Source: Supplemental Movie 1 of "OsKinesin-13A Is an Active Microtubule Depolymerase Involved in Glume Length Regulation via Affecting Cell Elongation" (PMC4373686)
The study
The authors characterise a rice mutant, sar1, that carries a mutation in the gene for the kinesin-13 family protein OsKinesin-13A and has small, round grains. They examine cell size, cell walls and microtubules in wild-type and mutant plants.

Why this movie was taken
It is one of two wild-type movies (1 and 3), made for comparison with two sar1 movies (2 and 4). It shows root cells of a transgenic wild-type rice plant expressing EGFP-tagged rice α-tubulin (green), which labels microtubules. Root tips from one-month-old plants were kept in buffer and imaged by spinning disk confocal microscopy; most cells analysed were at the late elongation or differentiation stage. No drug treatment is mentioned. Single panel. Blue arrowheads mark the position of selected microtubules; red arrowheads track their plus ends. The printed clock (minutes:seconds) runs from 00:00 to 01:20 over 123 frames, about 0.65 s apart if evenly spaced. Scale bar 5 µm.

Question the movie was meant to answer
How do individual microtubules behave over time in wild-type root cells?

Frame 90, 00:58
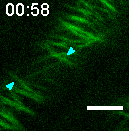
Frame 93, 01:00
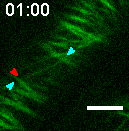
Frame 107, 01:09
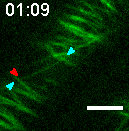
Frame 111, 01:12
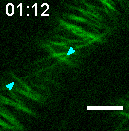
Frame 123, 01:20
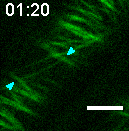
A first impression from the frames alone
The plus end arrives at near full speed, then holds for about 15 s at a steep contact without shrinking or visibly crossing. Seen: the trace lengthens until about 01:04-01:05. From then to 01:20 it stays about 6 µm long and reaches, or nearly reaches, the strand. No polymer is visible beyond the strand and the end does not retreat. Established (cited in the notes): in Arabidopsis, steep encounters end in crossover or catastrophe, often after a pause. Inference: the strand physically blocks the tip. Alternatives are a chance pause like the one in mid-gap, or a dim tip hidden over or under the bright strand. This is the only collision in the movie, and it is relevant to a kinesin-13 study because a motor that promotes depolymerisation could set how long a stalled tip survives.

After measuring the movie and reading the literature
Growing microtubule stalls when it hits another
In one living rice root cell, one growing microtubule ran into another at a steep angle and made no visible progress past it for at least 15 seconds without shrinking, a stall already well described in Arabidopsis.

What is missing comes first. There is no growth marker, the movie ends during the hold, and neither sar1 movie gave a matching steep encounter. The cause of the stall, and any role of kinesin-13, are untested. Of two steep encounters measured in the wild-type movies, one stalled and one crossed.

The stall itself is seen. A lone microtubule grows across an empty gap and meets the first strand of the next group at about 65°. It moves at roughly 8 µm/min in its last micrometre and reaches the strand at frame 98-99. From then to the last frame, about 15.7 s, the segment before the strand stays lit, so the end does not retreat. Past the strand nothing appears. That absence was tested by adding a synthetic microtubule of normal brightness to the same frames: a tip 3 px past the strand centre would have read +14 to +21 levels, and the movie reads -1.3±1.6. Even the slowest equally long window on the free track would have carried the tip that far, though only about three such windows are independent.

Several measurements limit the claim. The blue arrowhead hides the path further on. The same end slowed for about 6.6 s in mid-gap with no strand there. Late in the hold the end swings about 0.15 µm toward the strand's free end, and the near flank of the strand brightens. That could be a blocked tip bending or a tip slowly turning along the strand; the intensity tests do not separate the two.

In movie 3 the plus end meets a brighter strand almost at right angles and emerges beyond it, about 8 px in 27 frames against about 23 expected from its approach (kymograph), so there was at most a slight slowing. This shows that the method sees crossings and that stalling is not the rule. Movie 2 ends at a shallow contact; movie 4 was judged by eye.

The best reading is an encounter-induced pause (inference, about 65%), ahead of turning along the strand and a chance pause.

Figure 6A shows the event, its arrowhead unmoved between 70 and 80 s, without comment; the paper reports pooled values only. Arabidopsis contact pauses average 19±11 s, stalled ends can bend, and crossovers are common (PMC4715342). The rice event fits that range. What is left as new is one unfinished example in another species.

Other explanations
1. Turning along the strand (slow growth, zippering), about 15%. For: the end swings toward the strand's free end; near-flank gain of 13-22 levels at x=17-18.5; strand signal up 5-8 at x=16.5-18. Against: strand segments away from the contact also rise 2-7 levels, and 65° is steep for bundling (established knowledge).

2. Chance pause, about 14%. For: the same end slowed mid-gap for about 6.6 s, frames 63-73, with no strand there. Against: 0 of 57 overlapping windows of this length on the free track advanced less than 5.0 px, but only about 3 are independent, so this is weak.

3. Crossing hidden under the arrowhead or by leaving focus, about 4%. For: the arrowhead lies on the path. Against: the injection test shows a tip at x=15.5 or beyond would have been seen at normal brightness.

4. Drift or annotation artefact, about 2%. Against: drift 0.3 px or less; the tip was measured from signal, not from the red arrowhead.

5. A kinesin-13 effect on how long the tip survives: untested, not part of the explanation.

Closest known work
PMC4715342 (opened), Arabidopsis cotyledon and leaf pavement cells: the nearest. Same: an incoming plus end pauses on contact with a barrier microtubule (mean 19±11 s, 10-80 s; 91.7% of encounter catastrophes preceded by a pause); stalled ends bend, read as a physical barrier; crossovers far outnumber catastrophes. It names kinesin-13A among catastrophe-inducing proteins whose collision preference is unknown. Differs: species and organ; its pauses ended in catastrophe, this one has no ending. Left as new: only one rice root example.

PMC11439384 (opened by keyword): rice tubulin/MAP co-expression vector; the passages returned held no encounter measurements.

PMC5443160 (abstract only, not opened): Arabidopsis katanin mutant and microtubule dynamics.

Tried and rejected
Single-step edge fits failed after frame 99 because the strand profile dominates; replaced by pre-arrival subtraction and per-position change-points, then checked by injecting synthetic polymer. A straight-line kymograph of movie 3 missed the bent path; a piecewise path worked. Strand intensity and centroid tests could not settle turning along the strand.

